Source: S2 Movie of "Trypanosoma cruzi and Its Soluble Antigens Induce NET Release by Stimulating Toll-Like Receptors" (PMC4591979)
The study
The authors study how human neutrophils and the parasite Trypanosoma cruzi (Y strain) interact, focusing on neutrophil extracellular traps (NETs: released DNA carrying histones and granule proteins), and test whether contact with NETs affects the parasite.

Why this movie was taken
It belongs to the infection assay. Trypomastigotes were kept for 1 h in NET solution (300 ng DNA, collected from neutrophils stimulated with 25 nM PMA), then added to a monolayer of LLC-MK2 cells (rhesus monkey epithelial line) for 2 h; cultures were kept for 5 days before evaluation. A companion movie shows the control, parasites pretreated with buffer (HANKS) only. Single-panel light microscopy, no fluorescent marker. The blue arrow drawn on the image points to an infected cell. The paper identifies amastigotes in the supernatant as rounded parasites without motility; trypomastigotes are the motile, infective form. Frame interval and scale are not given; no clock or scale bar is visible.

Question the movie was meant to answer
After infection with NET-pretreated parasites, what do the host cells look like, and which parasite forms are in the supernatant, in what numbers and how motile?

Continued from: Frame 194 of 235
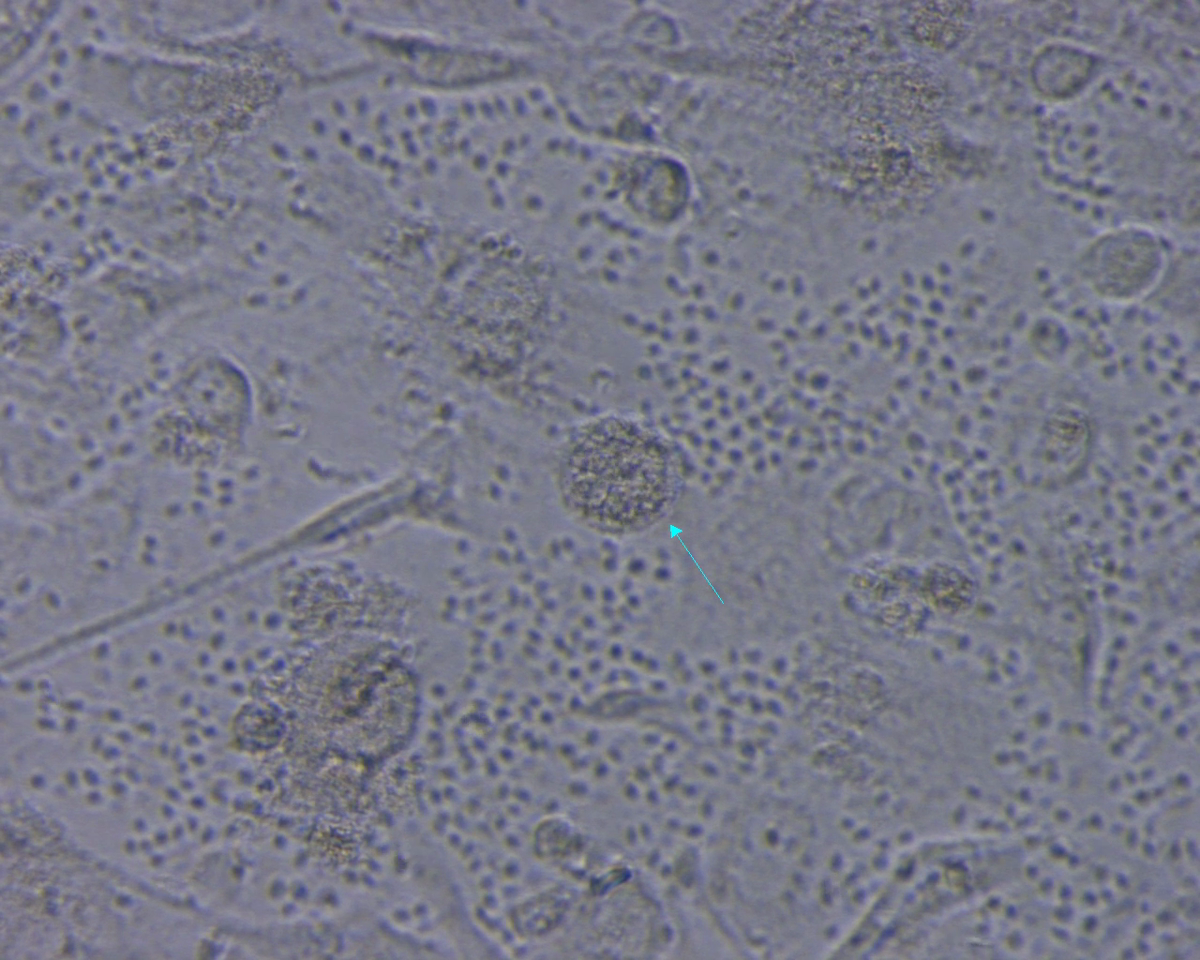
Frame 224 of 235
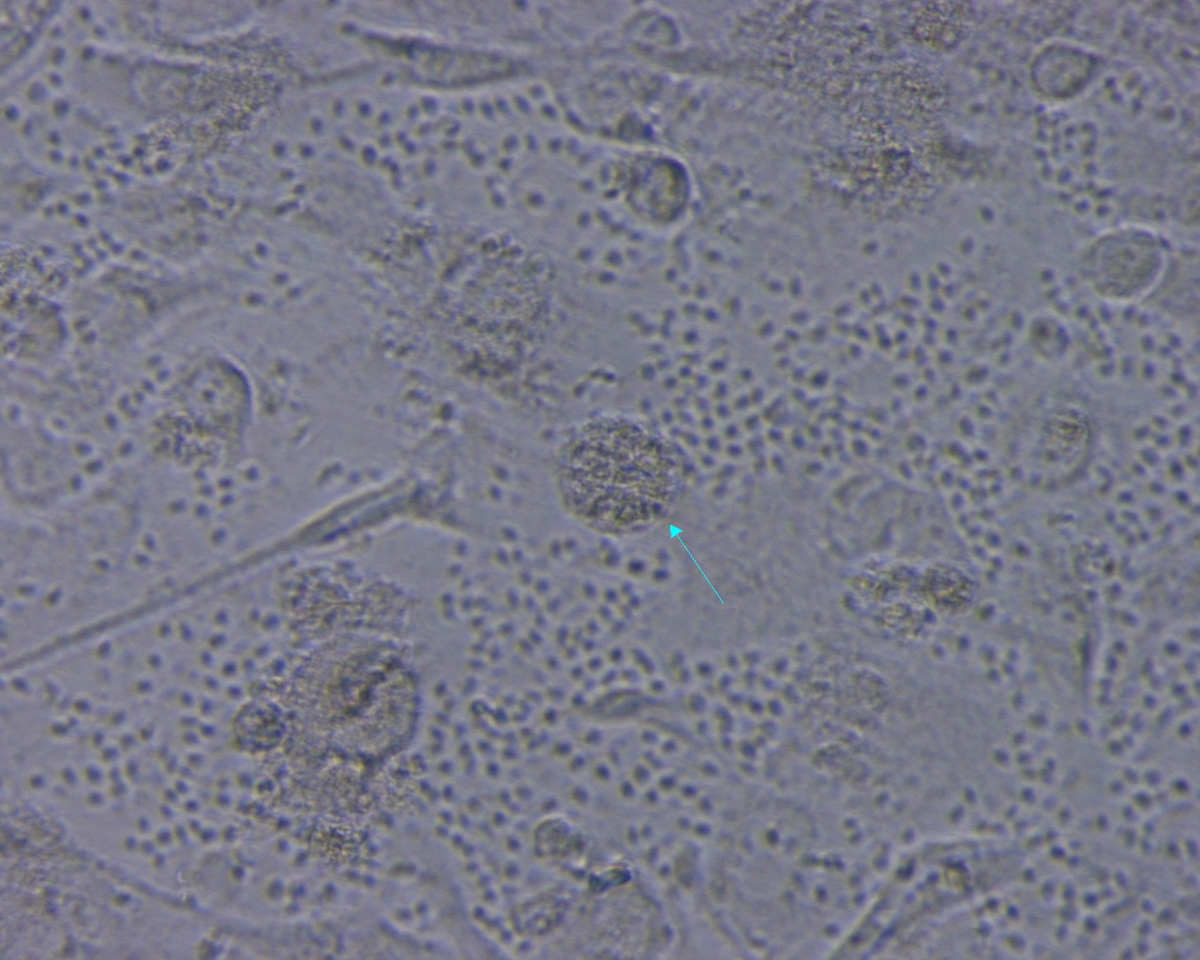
The scattered free flagellates are still beating close to where they began, so lasting motility with little travel now spans most of the recording. Near the arrowed cell, the curled, faint parasite opens again into a dark, bent body across the gap, so it had curled or tilted and not lost its flagellate form. The ring between the large granular cell and the small spindle-shaped cell likewise unrolls into a dark, wavy line. Beside the long spindle-shaped cell, the parasite alternates between compact, hooked and extended postures. Their flagella evidently still bend the body; loose attachment or weak propulsion probably prevents swimming.

The amastigote-like majority keeps its arrangement, each shifting by only a fraction of its length, so the population outside the packed cell remains mostly non-motile and rounded. The arrowed cell's granules rearrange repeatedly while its border stays closed, consistent with live parasites moving inside. No release or rupture is visible, so parasites already free probably came from cells that broke open before filming.

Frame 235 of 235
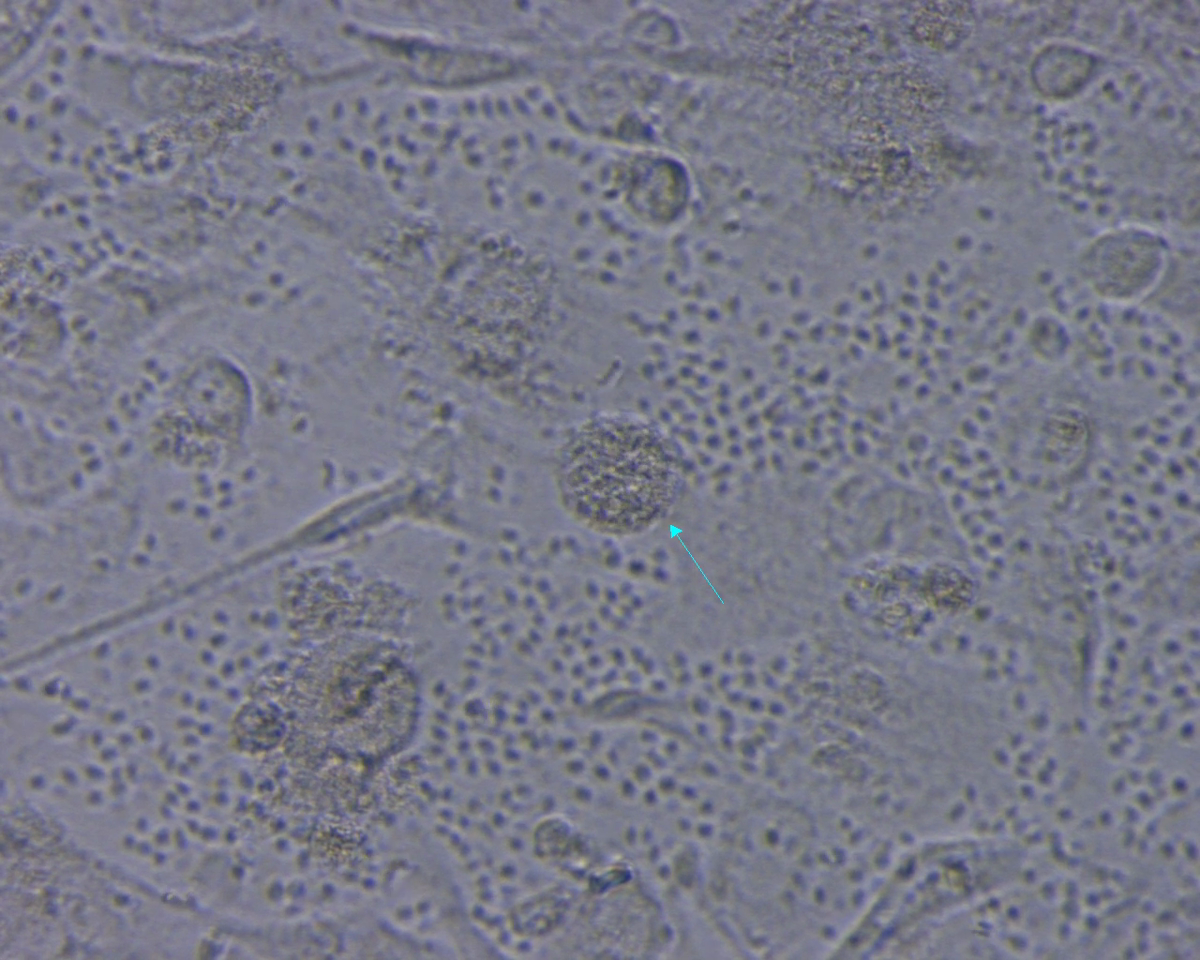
The culture ends as it began: mostly still, amastigote-like parasites, with about fifteen live flagellates beating, most of them in place. Near the arrowed cell, one straightens into a slender oblique body with a compact second body beside it, while the parasite between the large granular cell and the small spindle-shaped cell coils from a wavy line into a dark knot. Beside the long spindle-shaped cell, another goes from extended to compact and ends short and bent. A small, dark, kinked body beside the elongated host cell is the flagellate there, still changing shape.

The arrowed cell's contents keep reshuffling inside a closed border, so live parasites probably remain trapped in it. NET pretreatment therefore did not abolish infection or stop every parasite from becoming motile again. The low share of motile forms could reflect impaired conversion or simply the stage of the cycle; only the HANKS control and counts over many fields can separate a NET effect from these.

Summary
*Trypanosoma cruzi* invades host cells as a motile trypomastigote, multiplies in the cytosol as a round amastigote, and normally converts back before the cell ruptures. This culture, filmed five days after infection with NET-treated parasites, shows a damaged LLC-MK2 monolayer among many hundreds of rounded, amastigote-like parasites. Times are frame numbers, because the interval is unknown.

From frame 1 to 235 the rounded majority keeps its arrangement, apart from small random shifts and shared drift and focus changes, the largest around frame 97. About fifteen scattered parasites (12–17 motile sites in any short window) bend, coil and pivot from the start to the end. Most stay within one or two body lengths; one, near a ragged granular cell, creeps about two body lengths by frame 45 and returns by frame 75. The arrowed host cell stays round and closed while its contents change in every frame, far more than in any granular neighbour, so live parasites are probably moving inside. No rupture, release or invasion is visible.

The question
The movie answers largely, for one field. The host monolayer is granular and ragged, and the arrowed cell is rounded and packed (frames 1, 79, 134 and 235). The visible parasites are overwhelmingly round to oval and non-motile, as expected of amastigotes, many hundreds per field. Only about fifteen are clearly motile, slender forms, probably trypomastigotes or parasites converting into them, and they beat mostly in place (for example frames 1–31, 85–87, 97–114 and 224–235).

Treated parasites, or some of them, therefore still infected, multiplied and produced some motile progeny. In the companion HANKS field, the same motion measure finds about 160 motile sites, roughly ten times as many, among rounded forms of broadly similar abundance. Fewer motile forms after NET treatment fits the pair of movies, but each is one chosen field, stage is judged by shape and movement only, and neither gives a supernatant count.

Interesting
1. The flagellates beat but hardly travel, and most motile parasites in the HANKS field also stay near one spot over similar numbers of frames. NET exposure is therefore not needed to explain poor travel; attachment to the monolayer or confinement inside thin cells would do. The NET-linked difference is in how many parasites move. I am fairly confident of the contrast between these two fields and unsure that it generalises. Blinded counts over many fields and days, with DNase-treated NETs as a control, would test it.

2. The arrowed cell's contents churn while its border holds; packed cells in the HANKS movie churn too. In other cultures intense trypomastigote movement precedes sudden egress, with the host membrane intact until then (PMC8262949), while amastigotes beat only a short flagellum at about 0.7 Hz (PMC10128032). Vigorous churning therefore suggests converted or converting parasites. I am confident of internal movement and unsure of stage. Stage-specific antibodies and filming until rupture would test this.

3. Many rounded parasites form evenly spaced, single-layer patches that hold their arrangement; each moves only about a third of its length over 120 frames, in a random, Brownian-like way. Some may lie inside thin, spread host cells and not in the supernatant, which would change the count; settling onto the monolayer explains the pattern too. My confidence is low. Antibody staining before and after permeabilisation, with a host membrane dye, would distinguish them; gentle washing would help.

